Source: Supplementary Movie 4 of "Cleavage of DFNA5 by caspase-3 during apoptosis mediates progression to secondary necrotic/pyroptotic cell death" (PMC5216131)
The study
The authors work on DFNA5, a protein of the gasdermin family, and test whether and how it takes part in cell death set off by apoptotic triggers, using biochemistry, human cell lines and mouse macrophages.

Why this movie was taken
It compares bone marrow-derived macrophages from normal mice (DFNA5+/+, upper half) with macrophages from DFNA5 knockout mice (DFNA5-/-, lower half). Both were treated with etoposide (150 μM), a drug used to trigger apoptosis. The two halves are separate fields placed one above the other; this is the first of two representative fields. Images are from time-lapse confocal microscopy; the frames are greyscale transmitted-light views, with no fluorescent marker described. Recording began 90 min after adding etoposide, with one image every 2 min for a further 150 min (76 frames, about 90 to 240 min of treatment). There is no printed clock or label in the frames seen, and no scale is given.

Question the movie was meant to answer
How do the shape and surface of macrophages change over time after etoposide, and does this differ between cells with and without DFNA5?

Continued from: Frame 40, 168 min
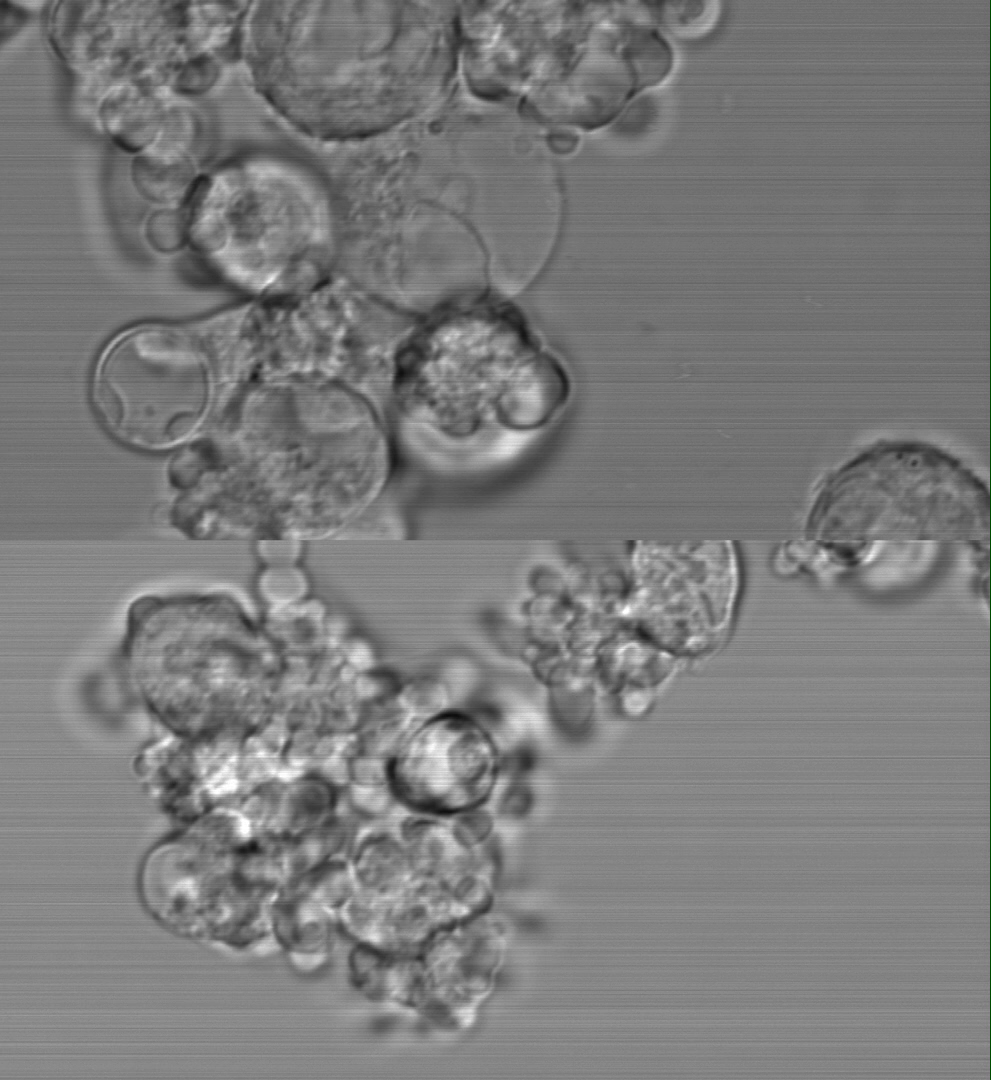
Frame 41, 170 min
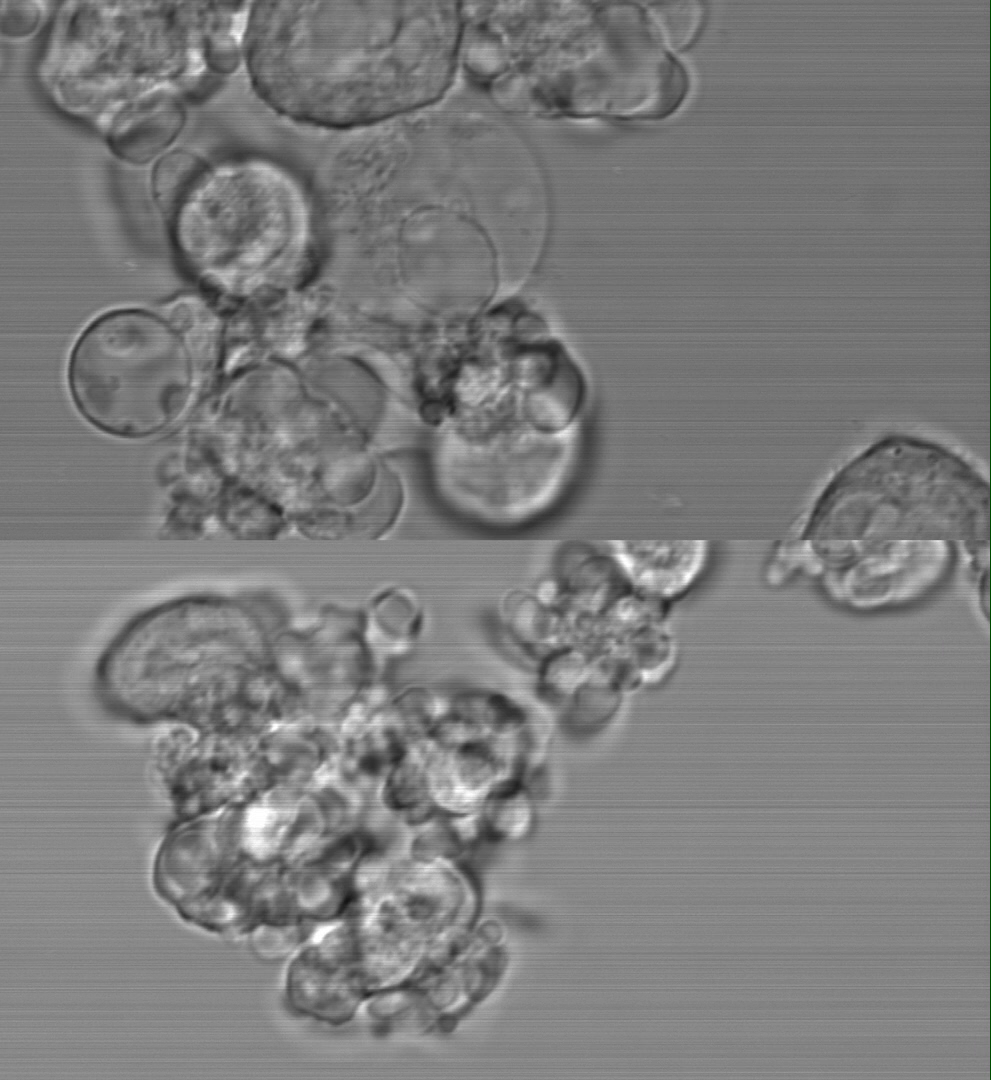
Blebbing is still remodelling dying macrophages of both genotypes within 2 min, while the probable central DFNA5+/+ ghost barely moves. It keeps its faint envelope at nearly the same size, as expected once osmotic swelling has run its course. A rounder inner membrane now shows within it, probably a swollen nuclear envelope. The second cell's clear sphere also persists without growing, its few bodies still against the wall, and the dark line around it suggests that this cell's outer membrane still separates different fluids.

Two more DFNA5+/+ cells are changing. The lower-right one now bears a large, smooth dome where a blurred bright rim lay at 168 min, and the bottom-left one breaks into overlapping clear lobes. Both may be starting to swell, but the dome remains bright and out of focus, so a large bleb is equally possible.

Among DFNA5-/- cells, the compact central one becomes ringed by blebs again, and the upper-left one re-extends a smooth lobe. Such renewed shape changes suggest a cortex still generating force, and no persistent pale balloon has appeared.

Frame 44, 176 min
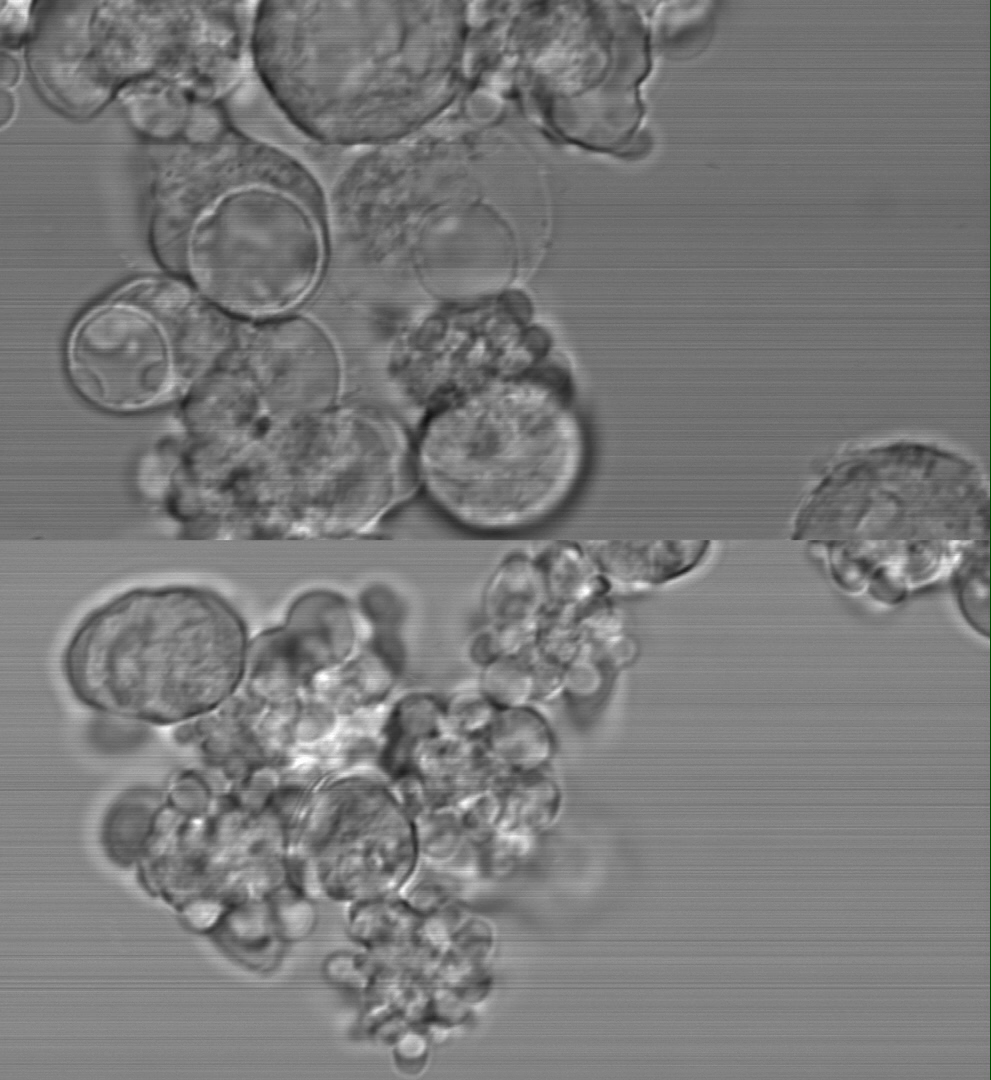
A third DFNA5+/+ macrophage starts to swell and lose refractility. The left neighbour of the central ghost, dense at 170 min, broadens by 172 min, and by 174 min it is a large, pale body of dispersed granules around a clear, smooth-walled sphere, probably a swollen nucleus. Water entry fits its fading, but its outer margin stays as dark as that of an intact cell, so any leak is probably still small. The second cell has reached a similar state: after blurring at 172-174 min, its sphere lies inside a wider body, with bodies still against the sphere's wall, as expected of a nucleus with clumped chromatin. In both, nuclear swelling is visible while the plasma membrane still gives a sharp edge. The central ghost remains faint and little changed.

The lower-right DFNA5+/+ dome rounds up but stays granular and refractile, so it may still hold its contents.

DFNA5-/- cells keep reshaping. The upper-left lobe rounds up, and the lowest cell squeezes its granular body into a round lobe beside its vesicle cluster by 176 min. The central cell, now a cluster of blebs, lies to the right of that lobe. All stay textured and contrasty, so the genotype difference is strengthening.

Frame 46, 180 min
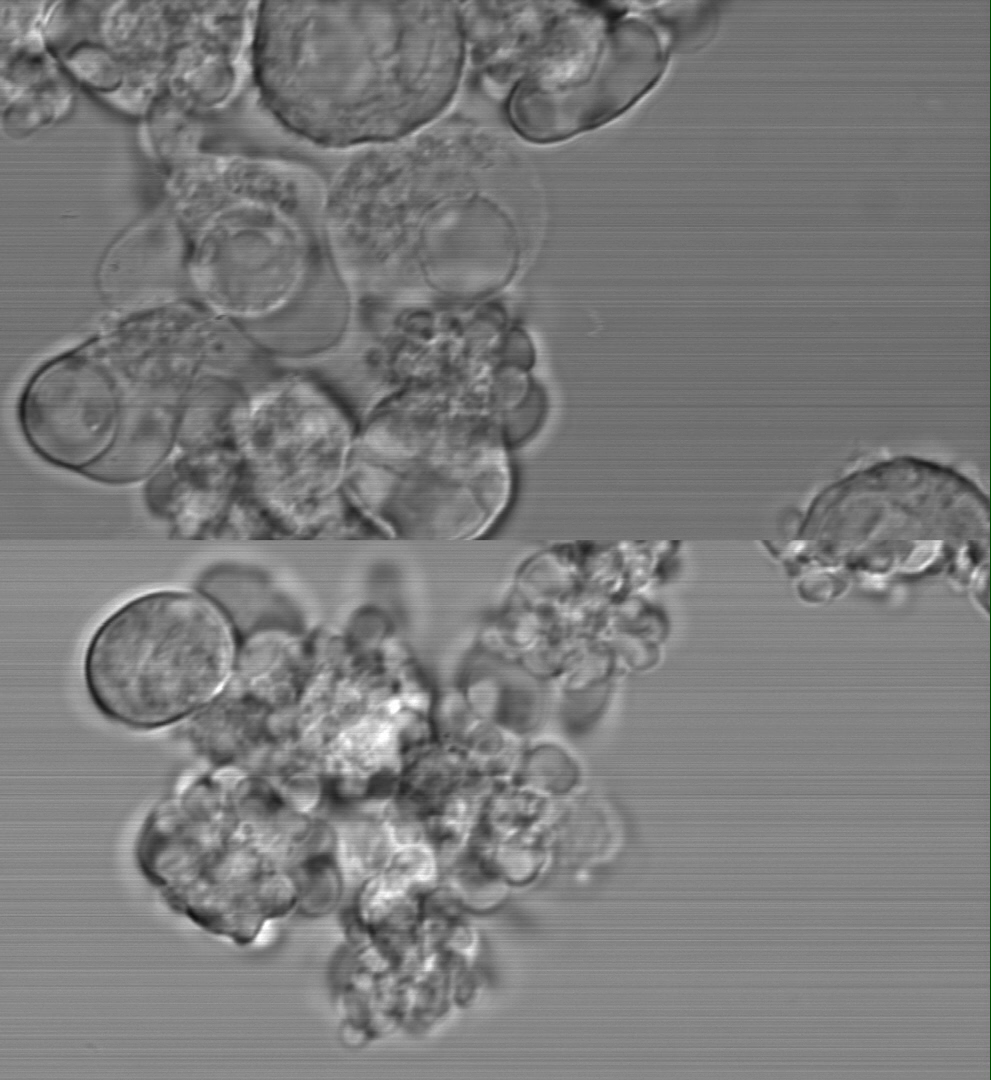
The third DFNA5+/+ macrophage now loses its barrier abruptly, as its plasma membrane lifts away from the contents. Still a granular, dark-edged body at 178 min, it has thin, clear lobes on both sides by 180 min, its granules gathered above the nucleus. Its nucleus looks smaller now, perhaps because it leaks or sits at another focal height. The second cell broadens around its nucleus but keeps a dark, sharp margin, so it may be taking up water while still holding much of its solute. The central ghost stays faint and open.

The lower-right DFNA5+/+ dome, granular through 178 min, turns largely clear with angular inner membranes by 180 min. Its edge remains dark, so an internal rearrangement or a focus shift is more likely than membrane failure, and overlap with its blebbing neighbour complicates this.

Among DFNA5-/- cells, the upper-left lobe becomes rounder and smaller but stays granular. The lowest cell's round lobe, which now fills the gap in the middle of the cluster, contracts by 178 min and is only a bright blur at 180 min, so it has probably left focus. A small, pale, thin-walled body beside the right-hand cell could be a leaky bleb, so membrane failure without DFNA5 is not excluded.

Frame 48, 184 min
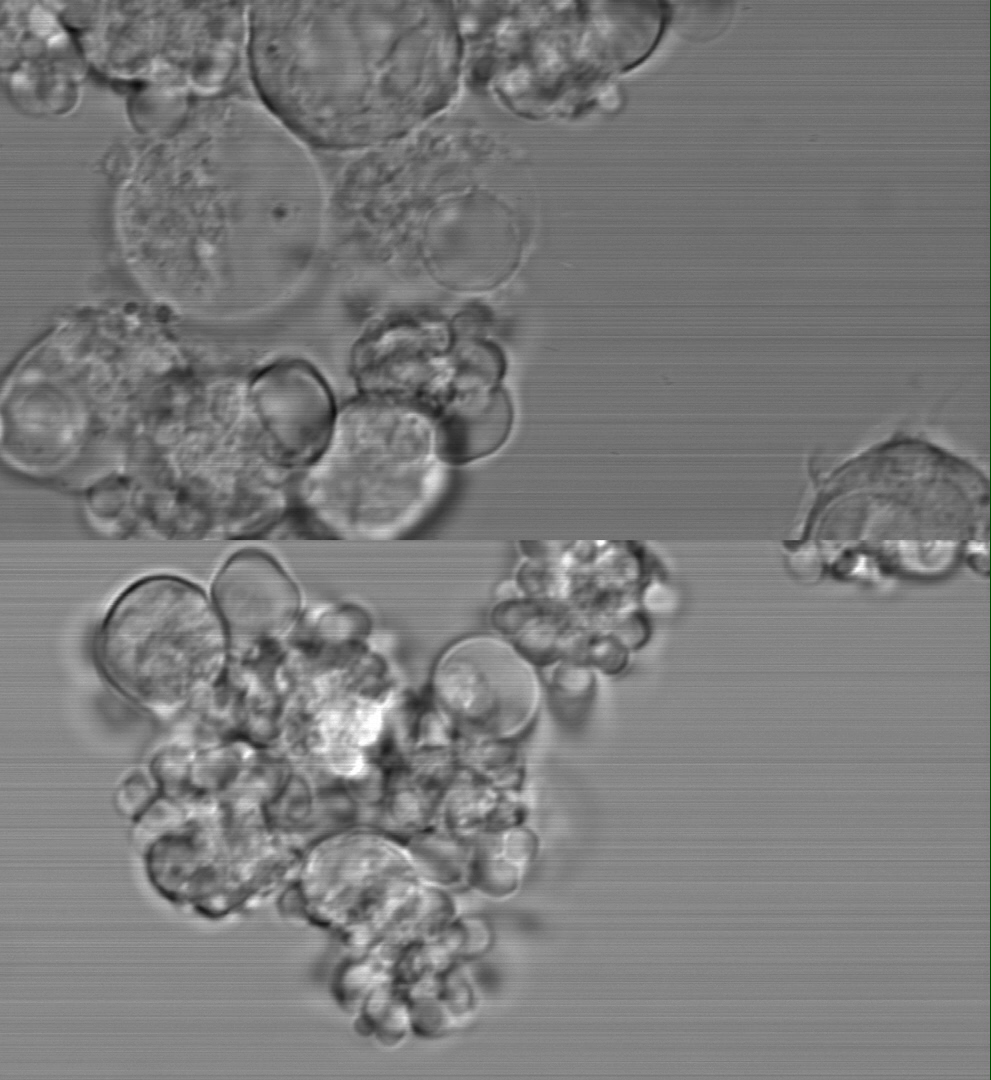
A DFNA5+/+ macrophage shows the clearest ballooning so far. The third ghost's separate clear lobes give way to one round, thin-walled balloon by 182 min, which barely widens over the next 2 min. Its granules lie to one side and its nuclear outline is no longer distinct. Water entry with loss of cortical attachment would let the membrane round up this way. The second cell broadens and its granules disperse around its nucleus, while the central ghost fades further. Between the second cell and the lower-right one, another DFNA5+/+ body loses refractility and spreads its granules, perhaps starting to fail.

The lower-right DFNA5+/+ cell is granular and refractile again by 184 min, as expected if its barrier still holds.

Among DFNA5-/- cells, the lowest cell's granular lobe is sharp again in the middle of the cluster from 182 min, so it had only left focus. A clear sphere beside the upper-right cluster, blurred before, now shows an off-centre body. It could be a large bleb or limited swelling, but most knockout cells remain dense and blebbed.

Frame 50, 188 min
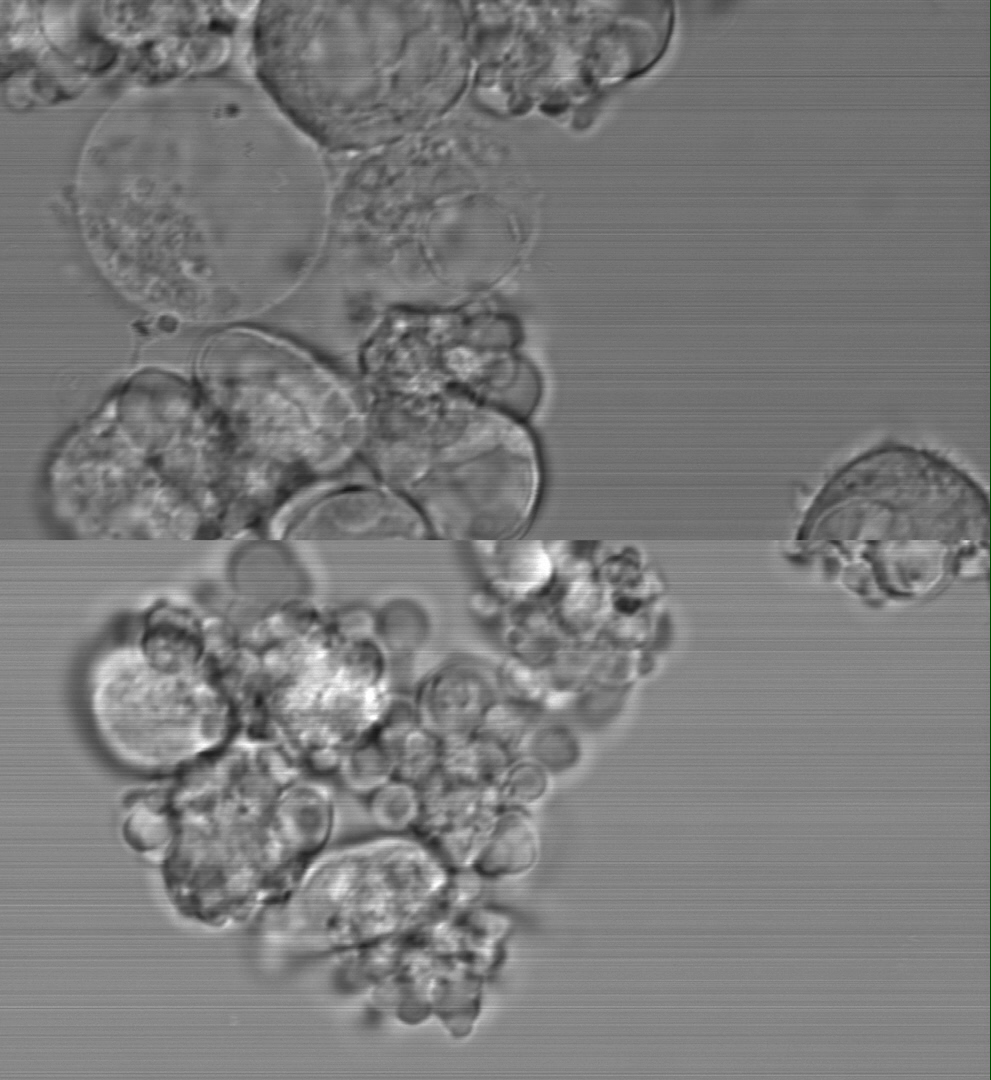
The third DFNA5+/+ ghost resumes swelling: its balloon is about a fifth wider by 188 min, mostly gained by 186 min, while its wall thins and its granules collect on one side. Water probably kept entering under the osmotic pull of trapped macromolecules. The central ghost instead draws in slightly, and its nuclear outline becomes broken and kinked from 186 min, perhaps as the nuclear envelope ruptures or buckles.

The DFNA5+/+ body next to the lower-right cell extends a smooth, thin-walled lobe, and the lower-right cell turns clear again. Since that cell has reversed before, neither is certain to have failed. The second cell's nucleus can no longer be made out as the crowded cells shift, while the large upper DFNA5+/+ cell remains smooth.

The DFNA5-/- clear sphere contracts into a smaller, textured lobe, favouring a reversible bleb over swelling. Other knockout cells keep budding and fragmenting without a lasting balloon.

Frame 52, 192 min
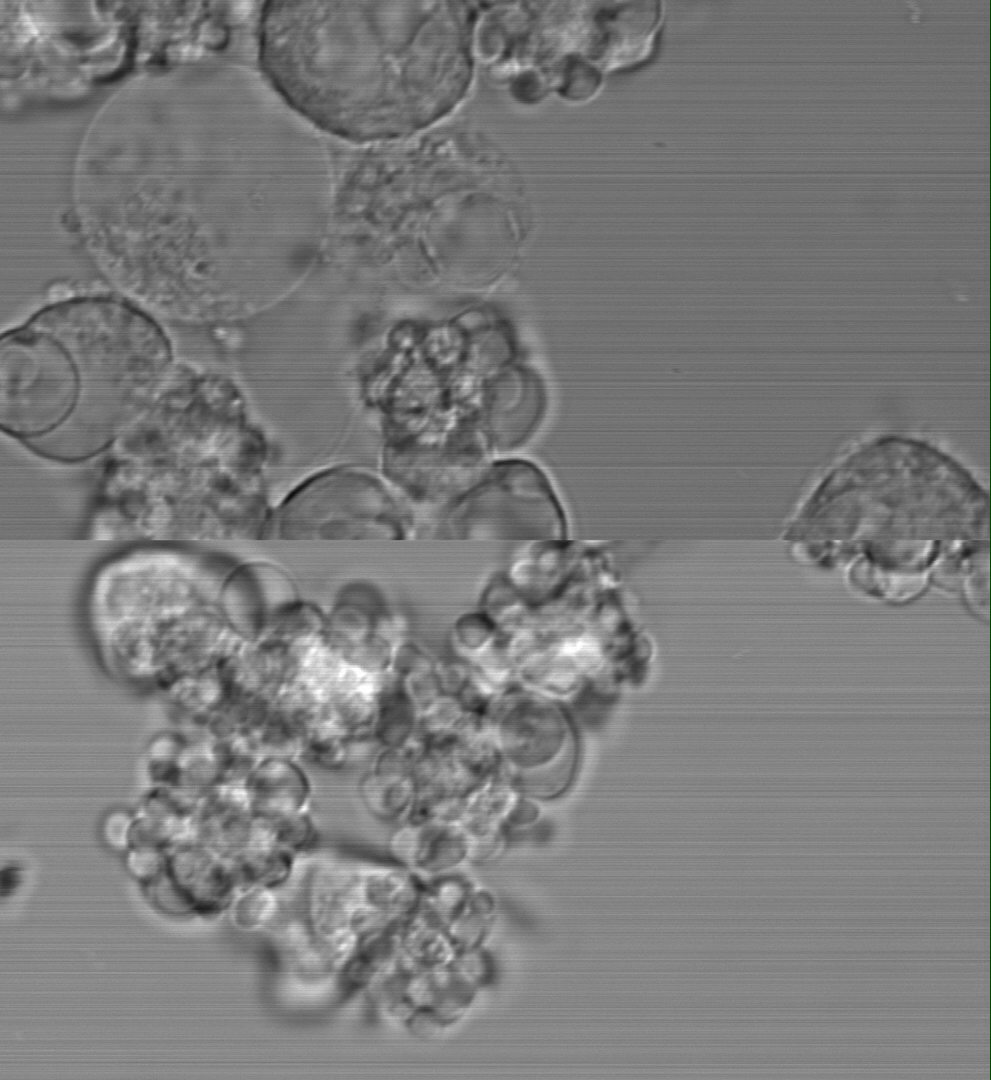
The two established DFNA5+/+ ghosts part ways. The balloon has widened by only a few percent since 188 min, so water entry has probably almost ceased. The central ghost, its nuclear outline still kinked, is now roughly a tenth narrower than at 176 min, which suggests that its macromolecules have leaked out and no longer hold the membrane open.

Next to the lower-right cell, the smooth lobe disappears by 190 min, leaving at most a faint arc in nearly clear space. It may have burst or become a ghost, but the crowded cells are shifting, so withdrawal or movement is possible. A smooth cell with a round inner sphere is sharp at the edge again from 190 min. Its position, granules and clumped nucleus identify it as the second DFNA5+/+ cell, probably out of focus at 186-188 min. Its dark margin shows that it still holds most of its contents, although its nucleus has looked clear since 166 min.

DFNA5-/- cells keep fragmenting. The lower-left one goes from a granular body to a dense cluster of lobes by 192 min. Pale, thin-walled spheres beside the upper middle and right-hand knockout cells show that individual blebs can swell or thin without DFNA5, though no whole knockout cell has ballooned.

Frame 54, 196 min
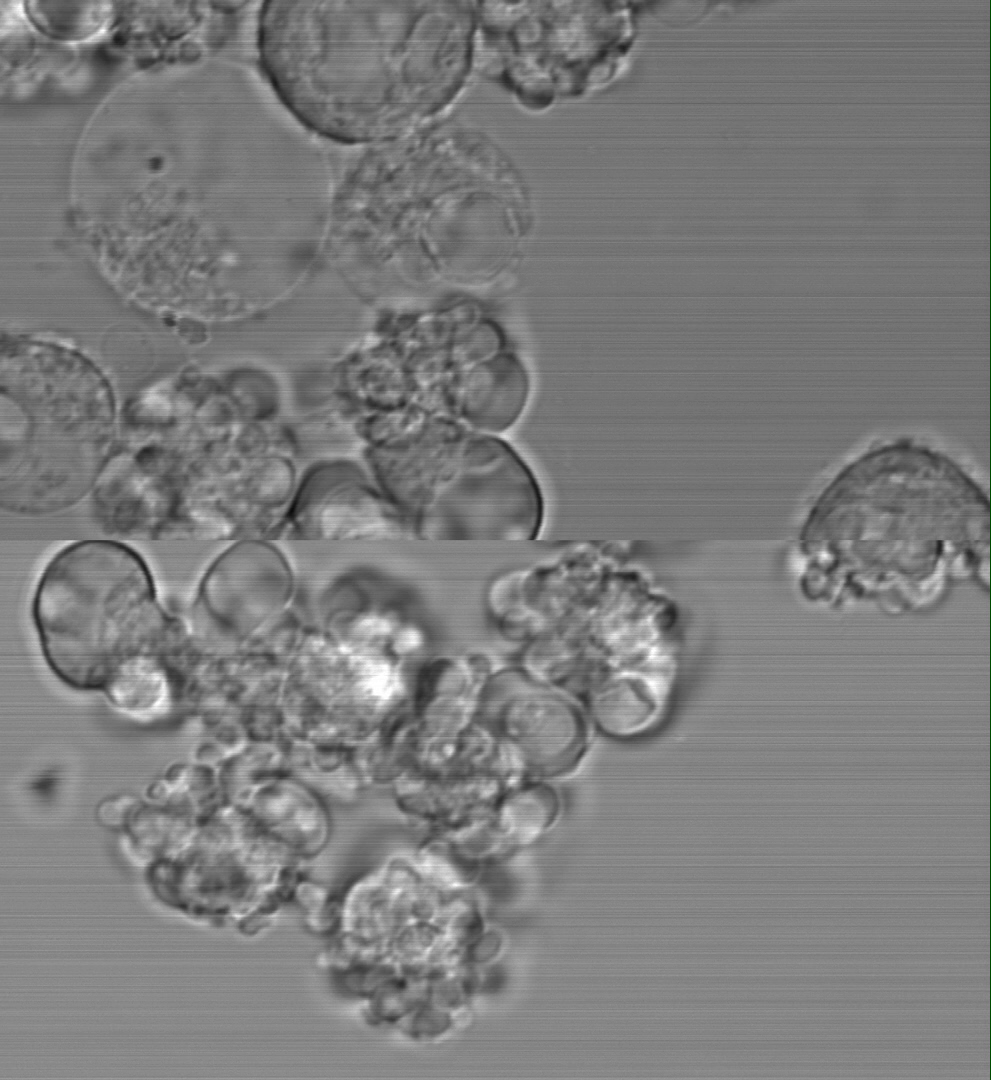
Most DFNA5-/- macrophages are still reshaping their surfaces, as expected if the cortex keeps pulling against a membrane that still holds pressure. The lowest cell takes its round granular lobe, separate for about 20 min, back into one compact, blebbed body by 196 min, so a detached-looking lobe need not be a dead fragment. The upper-left cell has a large, smooth, granular lobe in focus by 194 min. By 196 min it becomes oval and its granules lie mainly toward the cell body, leaving clearer cytoplasm beyond. A neighbouring lobe broadens and thins. Both keep distinct margins, which favours large blebs, although local water entry is possible. The right-hand cell's pale sphere persists around a round inner body, so limited swelling without DFNA5 remains plausible.

Among DFNA5+/+ cells, the second cell at the edge has a softer margin and more dispersed granules, perhaps the start of barrier failure, but it is drifting out of view and focus may contribute. The granular lower-left cell becomes visibly lobed by 196 min, and the lower-right dome keeps a dark margin, so that cell probably still holds its contents. The balloon and central ghost barely change, consistent with little remaining osmotic drive.

